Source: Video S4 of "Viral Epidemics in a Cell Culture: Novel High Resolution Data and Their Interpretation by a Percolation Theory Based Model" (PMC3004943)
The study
The authors expose confluent monolayers of astrocytes, cultured from the brains of newborn mice, to a modified pseudorabies virus and follow infection over time by live imaging and in fixed cultures, comparing the observations with a computer model.

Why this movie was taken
It gives a closer view of one representative microscopic field, where other movies cover larger stitched areas. The virus, Ba-DupGreen (BDG), carries a GFP gene under a cytomegalovirus immediate-early promoter, so infected cells make GFP early in infection. Fluorescence is shown in greyscale; brighter means more GFP. The paper indicates the low virus dose (2.5×10^4 PFU/ml, about 0.017 per cell), given for 1 h and then washed off. Single panel, 10x or 20x objective (which one is not stated), images every 10–20 min. The red clock, read as hours:minutes, runs from 00:00 to 31:22; whether zero is the moment of virus exposure is not stated. No scale bar.

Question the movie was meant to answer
Does GFP signal change in this field over time, and if so, when and where?

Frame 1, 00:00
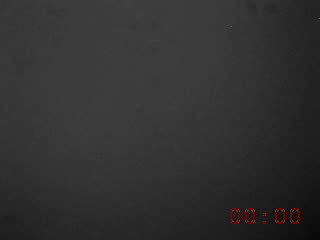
The system is a confluent sheet of mouse astrocytes, flattened glial cells in close contact, challenged with a sparse dose of pseudorabies virus. In alphaherpesviruses generally, envelope glycoproteins bind the cell surface and drive membrane fusion, capsids ride microtubules to the nucleus, and viral DNA is released there. The host's own transcription machinery can then read the cytomegalovirus promoter, so GFP should report early viral gene expression, well before progeny virions are released. Those virions can reach neighbours across cell contacts or through the medium. At about 0.017 infectious units per cell, roughly one astrocyte in sixty would be infected by the inoculum, leaving most as potential targets for later rounds. The movie therefore asks whether cells here switch on GFP, and whether any signal stays isolated, spreads outward or fades.

At clock zero, no astrocyte has made detectable GFP: neither the field nor the close-up shows a cell-shaped signal above the smooth background. The few tiny specks are too small to identify as infected cells. Uninfected astrocytes carry no label, so the sheet itself is invisible, and darkness cannot separate uninfected cells from those in which virus has entered but GFP has not yet accumulated.

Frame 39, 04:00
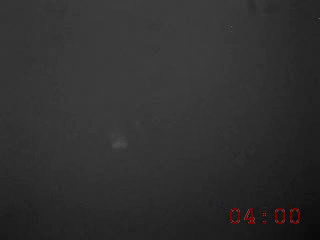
One astrocyte, or possibly two touching ones, has begun making GFP, the first sign of viral gene expression in this field. The sheet stays dark for about the first two hours. A barely detectable patch emerges near 02:31, is clear by 03:22 and is slightly brighter and more compact by 04:00, with a dimmer region alongside that could be thinner cytoplasm of the same cell or a neighbour.

This gradual rise fits a viral genome that has reached the nucleus and is being transcribed, with GFP accumulating as it is translated and its chromophore matures. The delay therefore includes reporter production as well as viral entry, and cannot be read as time since exposure because clock zero is undefined. The cell was probably infected directly by the sparse inoculum, given its isolation and early appearance. The surrounding sheet remains dark, so spread is not yet evident, though silent infections could be present.

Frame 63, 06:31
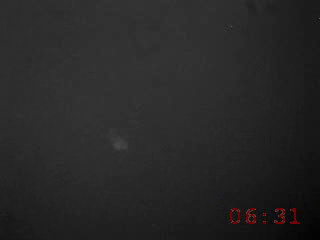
The infected astrocyte keeps making GFP and then levels off, but infection has not visibly spread from it. Its signal above the local background climbs by roughly a third between 04:00 and about 05:00 and then holds steady to 06:31. Early viral expression has therefore probably reached a balance, or GFP is simply being retained because it is a stable protein. The bright part and its dimmer extension persist together, which fits thick and thin regions of one flattened cell, though two adjoining infected cells remain possible.

A small spot about one cell length away switches on soon after 04:00, reaches a low steady level by 04:38 and stays in the same place. Its persistence shows it is real, but it is far smaller than a cell. It could be the tip of a GFP-filled process from the infected astrocyte, a fragment, or the brightest part of a very dim neighbour. The rest of the sheet stays dark.

In other cells, alphaherpesviruses spend several hours replicating DNA, assembling capsids in the nucleus and enveloping them in the cytoplasm before progeny leave. This astrocyte is probably somewhere in that sequence, and any newly infected neighbour would need further time to make detectable GFP. An infection that produces few or no progeny would look the same so far.

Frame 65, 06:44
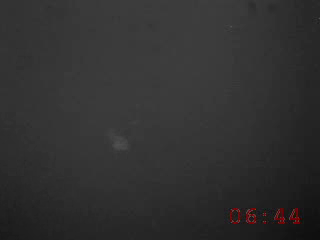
The infection has not visibly advanced in these 13 minutes: the same astrocyte, or touching pair, holds its GFP in the same place and outline, and no new cell has switched on the reporter. The whole field brightens together in a single step, including areas without infected cells, so this is a background or illumination shift rather than viral gene expression. Above that background the cell's peak signal is unchanged, so its GFP remains on the plateau it reached at about 05:00.

The small spot beside this cell also keeps its position and approximate level, but is still too small to call a second infection. GFP is generally a stable protein, so a steady signal cannot show whether the viral promoter is still active. Thirteen minutes is also short compared with the hours an alphaherpesvirus typically needs to produce progeny and start expression in a neighbour, so the lack of spread does not yet separate a productive infection from a stalled one.

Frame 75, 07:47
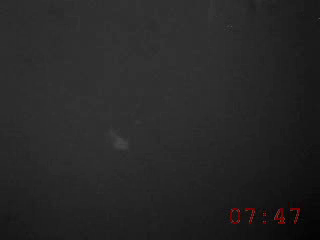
The infection is still confined to the original astrocyte or touching pair nearby, with no cell around it clearly switching on GFP over this hour. Its signal holds in place while the background dims across the whole field, so the lower overall brightness is not loss of GFP or cell death. A trace of light at the upper edge of the field, far from this cell, rises just above background from about 07:35. It could be another infected cell beginning expression, but is too faint to settle.

The first cell may be changing shape slightly: its dim extension looks narrower by 07:47, tapering from the brighter body. That fits a single astrocyte with a thick cell body and a thin process better than two neighbours. It could reflect early cytoskeletal retraction, which alphaherpesviruses commonly cause, but the difference is near the limit of this dim, compressed image.

The small spot next to this cell persists unchanged, so it is real, but it is too small to distinguish a process tip or cell fragment from part of a newly infected neighbour. Any progeny virus already passed to neighbours would still be silent until those cells made enough GFP.

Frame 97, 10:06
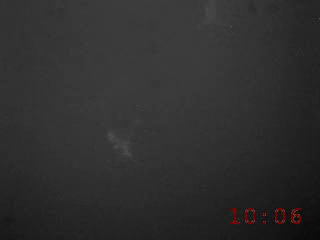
The infected astrocyte is remodelling, and a second cell has begun making GFP far from it, at the upper edge of the field. The first cell draws into a narrow band by 08:25 to 08:50, turns lumpy from 09:16 and has a ragged outline with short projections by 10:06. This strengthens the earlier suggestion of a shape change. Cytoskeletal retraction and rounding are known cytopathic effects of alphaherpesviruses. The pseudorabies US3 kinase breaks down actin stress fibres and promotes cell projections in other cells (PMC7694389), so this is probably such an effect, although blebbing or a newly lit neighbour overlapping it could look similar. With brightness now spread along the band, the thick-body, thin-process reading no longer holds well.

The distant patch strengthens steadily from the trace at 07:47, independently of the background. Dark sheet separates it from the first cell, so stepwise contact spread is unlikely. A slower infection from the inoculum, virus carried through the medium, or spread from outside the field are all possible. The small spot beside the first cell stays at its usual level, and by 10:06 a very faint strand reaches toward it from the cell. This favours the spot being part of a GFP-filled process, but local spread remains unproven.

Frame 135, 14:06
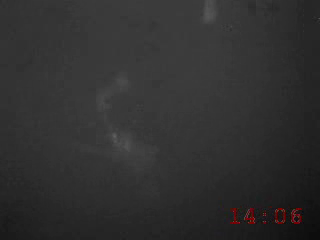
Infection now appears to be spreading locally: astrocytes around the first infected cell are switching on GFP. A faint patch a short distance away and a curved band below it come up almost together from about 10:19 to 10:32, and the band links the patch to one end of the first cell by 10:57. At the opposite end a broad dim area appears from about 11:00 and keeps growing, with a faint streak on the other side from about 12:15. All of these brighten steadily to 14:06 without the first cell losing signal, which favours separate, thinly spread neighbours making their own GFP over GFP draining out of the first cell. GFP is too large for gap junctions, and pseudorabies virus closes those junctions in other cells (PMC11774492), although cell fusion or a long process of the first cell is possible.

The roughly eight-hour lag after the first cell lit up fits one round of replication, transfer and reporter production. Late infections from the inoculum are less likely given this clustering.

The first cell contracts into a shorter body with bright lumps, supporting a cytopathic effect. The distant cell brightens steadily, confirming a second infection site. The small spot beside the first cell has not developed into a recognisable infected cell, and the strand toward it fades.

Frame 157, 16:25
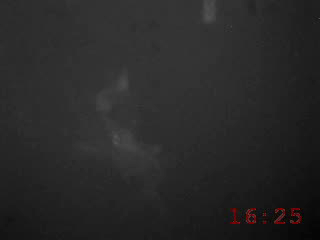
The infection is consolidating around the first site: the neighbouring astrocytes keep accumulating GFP, but no new focus appears. The broad area beyond the first cell gains clearer, angular edges and extends faintly outward by 16:00, while the streak on its other side persists. This fits thin, flattened cells filling with their own GFP, and makes out-of-focus glow from the first cell less likely. The curved band resolves into a rounded patch and a narrower, pointed one, probably two adjoining infected cells, although one cell retracting unevenly could look similar.

The first cell's bright lumps shift and vary in brightness from image to image, and are on the whole brighter from 15:35 than an hour earlier. That fits continued rounding or blebbing of a cell that still holds its GFP, with no sign of lysis.

The distant cell keeps its signal without any visible lit neighbours. It lit up later, so its progeny may not yet have produced detectable GFP nearby. The sheet away from both sites remains dark, so detectable spread is still local.

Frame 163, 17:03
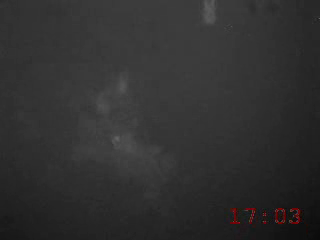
Infection at the first site is recruiting more astrocytes. By 16:50 to 17:03 new dim GFP fills the sheet between the first cell and the side streak, reaches toward the curved pair, and extends slightly beyond the far end of the broad area. The gain comes in uneven, cell-sized patches confined to the focus while the empty sheet shows only a smooth background change, so neither background nor blur explains it well. Their faintness fits thin, flattened cells early in GFP accumulation.

The curved pair separates into two smaller patches, as retracting infected cells might. The first cell's lumps draw into a compact, bright cluster, so its rounding or blebbing probably continues without loss of GFP.

The distant cell keeps its GFP, still without visible lit neighbours, and no new separate focus is clear.

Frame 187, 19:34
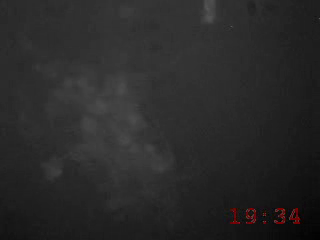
Infection at the first site has grown from a few astrocytes into a multicellular plaque, probably as a second round of spread becomes visible. From about 17:28, new cell-sized patches fill in around the first cell and the curved pair, and by 18:19 the lit area reaches well beyond them, mostly away from the distant cell. The patches sharpen even as the background dims, so earlier blur cannot explain the widening. The six- to seven-hour lag after the first neighbours lit up resembles the first lag, fitting another cycle of replication, transfer and GFP production.

One astrocyte beyond the plaque edge lights up by 17:41 to 17:53 and brightens steadily, with darker sheet between, and a faint patch appears at the upper edge of the field from about 18:45. Virus released into the medium could have seeded them, though contact through a long process or an unlit infected cell is possible. Such long processes may exist here: from about 18:06 to 18:19 a thin, faint GFP strand runs from near the plaque toward the distant cell across dark sheet. It could be an infected astrocyte's process or a very slender cell, but the movie cannot show whether virus travels along it.

The first cell's bright remnant lasts until 19:09 and is gone by 19:22, while the rounded cell next to it stays lit. It may have lysed or detached. The distant cell still has no clear lit neighbours.

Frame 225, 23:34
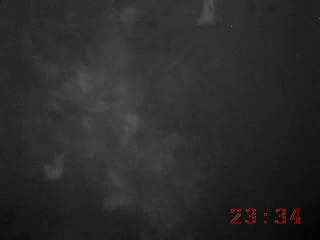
Infection keeps spreading outward through the astrocyte sheet while cells lit earlier are probably entering late cytopathic stages. Dim new GFP appears at several plaque margins. From about 21:16 a broad, cell-sized patch lights up on the side facing the distant cell, alongside the thin strand that already ran that way, and by 23:34 the lit area also reaches farther below the first site and toward the upper edge. Spread is therefore no longer mainly away from the distant cell. This gradual widening, without a clear pause, suggests overlapping replication rounds as infected neighbours fall out of step. The strand stays in place, most distinct between 20:00 and 22:45, as a real process or slender cell would. Pseudorabies virus induces thin tunnelling tubes that carry virus between neuronal cells (PMC13059447), but nothing here identifies this strand as one.

Inside the plaque, rounded patches present at 19:34 merge, weaken or become angular, and small dark gaps open. Retraction, GFP leakage or detachment could explain this, as could focus drift, since many outlines soften together. The first cell's compact remnant does not return, supporting its loss.

The isolated astrocyte beyond the plaque contracts into a notched, pronged shape from 22:06, clearer evidence of retraction. The distant cell changes shape without obvious lit neighbours, while the patch along the upper edge keeps brightening, probably another infected cell.

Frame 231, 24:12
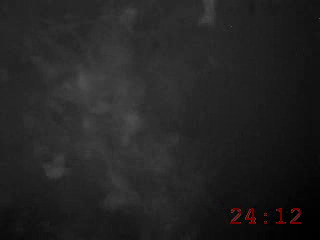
The infection does not advance clearly in these 38 minutes; the visible activity is mostly continued remodelling of cells already making GFP. The isolated astrocyte beyond the plaque changes from a pronged outline to a squatter body with a short side projection by 24:12. The distant cell's upper part narrows, leaving a wider foot. Both keep their GFP, so they have not obviously lysed, and cytoskeletal retraction under viral cytopathic effect remains the likeliest cause.

The plaque keeps its main patches and outer reach. It looks dimmer at 24:12, but the empty sheet dims too, so this is not evidence of GFP loss or cell death. Very faint texture between the plaque and the isolated astrocyte could be neighbours beginning expression, but it is too close to background to count as spread. A small bright point inside the plaque at 24:00 is gone at 24:12, perhaps a passing cell fragment. The interval is short compared with the six- to eight-hour lags seen earlier, so it does not show that spread has stopped.

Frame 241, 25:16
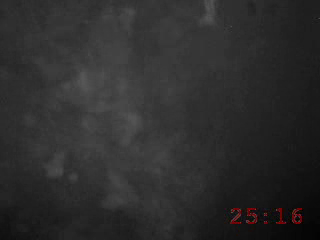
Infection is spreading around the distant site while cells already lit keep remodelling. Between the distant cell and the patch on the upper edge, an oval, cell-sized area lights up from about 24:38 and is distinct by 25:16, the distant cell's first convincing lit neighbour. A dimmer area appears just below the distant cell, patches brighten in the corner of the sheet beyond the plaque, and the margin below the first site extends. The empty sheet farthest from both sites does not gain in the same way, so these local patches are new GFP and not the background rise at 25:16. The oval cell lights up many hours after the distant cell did, and with the plaque margin now close, it could have been infected from either source.

The isolated astrocyte has probably pinched off a piece of itself. Its short side projection, just visible at 24:12, becomes a faint lobe by 24:25, condenses into a small round spot by 24:38 and sits across a dark gap from 24:50, while the main body keeps its GFP. This order fits a retracting process or bleb filled with GFP, a plausible late cytopathic effect. A thin thread could still connect the two, and a separate small infected cell rounding up beside it would look similar. The distant cell stays lit as its upper part slims, and a small patch on the plaque side nearer the isolated cell becomes rounder from about 24:50.

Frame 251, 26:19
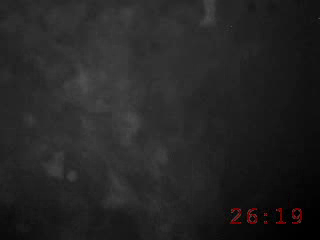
Infection continues to advance at several margins while infected astrocytes contract and round up. From about 25:28 to 25:53 a short streak lights up out in the dark sheet beyond the distant cell, and it persists. Patches fill the sheet on either side of the upper-edge cell, and the margin facing the empty sheet creeps outward below the first site. The still-empty sheet stays flat, so these are probably newly expressing cells and not background. The streak lies ahead of the continuous front, so virus in the medium or a long process could have reached it.

The small round body beside the isolated astrocyte stays close to it for the whole hour, becoming fuller and more sharply outlined by 26:19. A free fragment would more likely drift or fade, so a separate infected cell rounding up, or a bleb still tethered to the larger cell, now seems at least as likely as a shed piece. The larger cell tapers into a wedge but keeps its GFP, so it has not obviously lysed.

On the plaque side facing the empty sheet, a compact patch emerges from diffuse glow around 25:53 and persists. It is probably an already infected astrocyte drawing its thin cytoplasm together, though fresh GFP accumulation could contribute. The distant cell remains lit.

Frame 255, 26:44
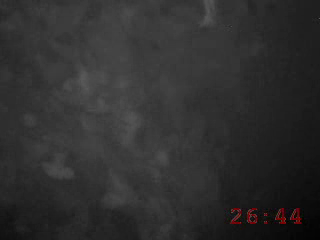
The isolated infected astrocyte and the small round body beside it come into contact. The dark gap between them is still present at 26:31, and at 26:44 they form one continuous GFP-filled outline, with a broad base where the round body lay and a blunt prong above. Two readings fit equally well: a tethered bleb drawn back toward the cell by cortical contraction, or a detached body, or a separate rounded cell, simply pressed against it. Contact alone does not show that they have merged. Alphaherpesvirus glycoproteins can fuse cells, but no membrane boundary is resolved here.

The compact patch at the plaque's edge toward the empty sheet persists and looks rounder, consistent with continued contraction. The distant cell keeps its narrow upper part and wider foot. Most of the brightening over the sheet is a smooth, field-wide background rise, but the plaque margin below the first site gains a little more than the empty sheet does, so slow outward spread probably continues.

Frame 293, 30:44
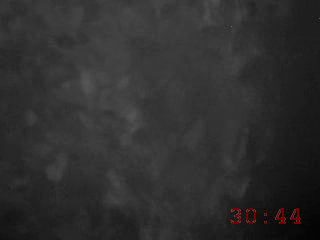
Infection is advancing into the formerly dark sheet on the side facing away from the isolated astrocyte. An elongated cell near the old margin stands out by 27:47, diffuse GFP fills the sheet beyond it from about 27:30, and a slanted streak emerges farther out by 29:16. By 30:44 it has strengthened and several elongated streaks lie near it, probably thin astrocytes or their processes newly making GFP. The front moves outward by roughly a tenth of the field's width while the sheet beyond stays at background, so illumination does not explain it. This fits another, overlapping round of spread, though virus carried in the medium could have seeded some cells.

Around the distant cell, infection now extends to its far side: a new patch is faintly visible there by 28:00 and brightens to 30:44, and the streak beyond it grows into a larger area. The distant cell's own signal drops at about 26:57 and splits into thin strands, consistent with late retraction or GFP loss.

The round body separates from the isolated astrocyte again by 26:57, is a distinct sphere at 27:22 and is absent by 28:00, favouring a detached bleb or rounded cell that came loose. The larger cell remains lit. The compact patch at the plaque edge also disappears abruptly at 26:57, possibly through detachment or lysis.

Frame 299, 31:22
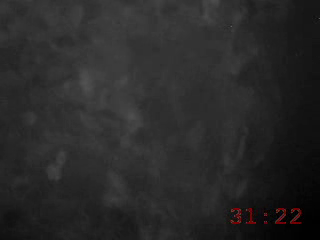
The infection front is still creeping outward as the movie ends, while cells behind it keep remodelling. At the margin facing the empty sheet, a faint arc of GFP beyond the streaks strengthens slightly by 30:57 to 31:22, though no new separate focus appears in these 38 minutes. The isolated astrocyte develops a waist by 30:57, and by 31:22 a small rounded lobe sits on a broader base. Both parts keep their GFP, so this is probably renewed contraction or blebbing under viral cytopathic effect rather than lysis, though two overlapping infected cells could look similar.

The streaks in the recently infected sheet persist in place, the larger ones outlining a narrow hook, which supports real GFP-filled astrocytes or processes. The whole field dims together, so this is not evidence of GFP loss. The distant site also stays lit.

Over the whole movie, GFP expression begins in one astrocyte, appears in its neighbours about eight hours later, then widens with additional separate foci. That pattern fits mainly local, repeated infection, with virus in the medium possibly seeding some cells, but GFP alone cannot establish the route.

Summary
Pseudorabies virus enters a few astrocytes in a confluent sheet. In alphaherpesviruses generally, viral DNA reaches the nucleus, progeny form over several hours, and neighbours are then infected. Here GFP reports early expression from the viral genome, not virus release.

One astrocyte, or a touching pair, lights up from about 02:31, is clear by 03:22 and levels off by about 05:00. It retracts from about 08:25 to 08:50, while a distant cell switches on GFP, from a trace near 07:35 to clear signal by 10:06. Neighbours of the first cell light up from about 10:20, and a multicellular plaque forms between 16:50 and 19:34. A separate astrocyte beyond its edge lights up by 17:53. The first cell's compact remnant is gone by 19:22 and does not return, probably through lysis or detachment.

The plaque then widens unevenly and almost continuously while infected cells contract and bleb, probably cytopathic effects. It extends toward the distant cell from about 21:16, the distant cell has a lit neighbour by 25:16, and from about 27:30 infection fills formerly dark sheet on that side. By 31:22 much of the field contains dim, patchy GFP, and the front is still creeping outward.

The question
Yes: GFP signal changes in time and place, and the movie answers this clearly in outline. The field has no cell-shaped signal at 00:00, one clear infected site at 07:47, a cluster around that site plus a distant cell at 17:03, a broad plaque with an isolated astrocyte and a lit neighbour beside the distant cell at 25:16, and streaks in the formerly dark sheet at 31:22.

Finer points are answered only partly. Faint GFP, a shifting background and uneven illumination blur the front and onset times, so small brightness changes count as expression only where they are local and cell-shaped. Clock zero is undefined relative to exposure, unlabelled cells are invisible, and the route of spread cannot be established.

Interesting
1. Infection may advance in overlapping rounds. Neighbours lit up about eight hours after the first cell, and the plaque expanded six to seven hours later. In one field of the paper's larger recording at the same dose (Video S1), neighbours lit up about six hours after a first cell. This could reflect replication, transfer and reporter delay. Confidence is moderate for the first lag, low for the second. Test: track cells with a nuclear label and a late-gene reporter, with and without a viral DNA polymerase inhibitor added after entry.

2. Separate foci appear beyond dark sheet, and a thin GFP strand runs from near the plaque toward the distant cell from about 18:19. The foci could be medium-borne virus, slow inoculum infections or contact through long processes. Pseudorabies virus induces virus-carrying tunnelling tubes in neuronal cells (PMC13059447), but the strand is not identified here. Confidence is high that the foci look separate, low on cause. Test: neutralising antibody or semisolid overlay after washing, with membrane-labelled astrocytes.

3. Infected astrocytes may differ in fate. The first cell's remnant vanished about 17 hours after lighting up, while the isolated astrocyte stayed lit for over 13 hours, repeatedly changing shape, until the movie ended. In Video S1 the bright core of one focus was still lit after more than 20 hours. This could mean variable death timing, but the follow-up is unequal; confidence is low. Test: longer imaging with a membrane-integrity dye and viral genome counts.

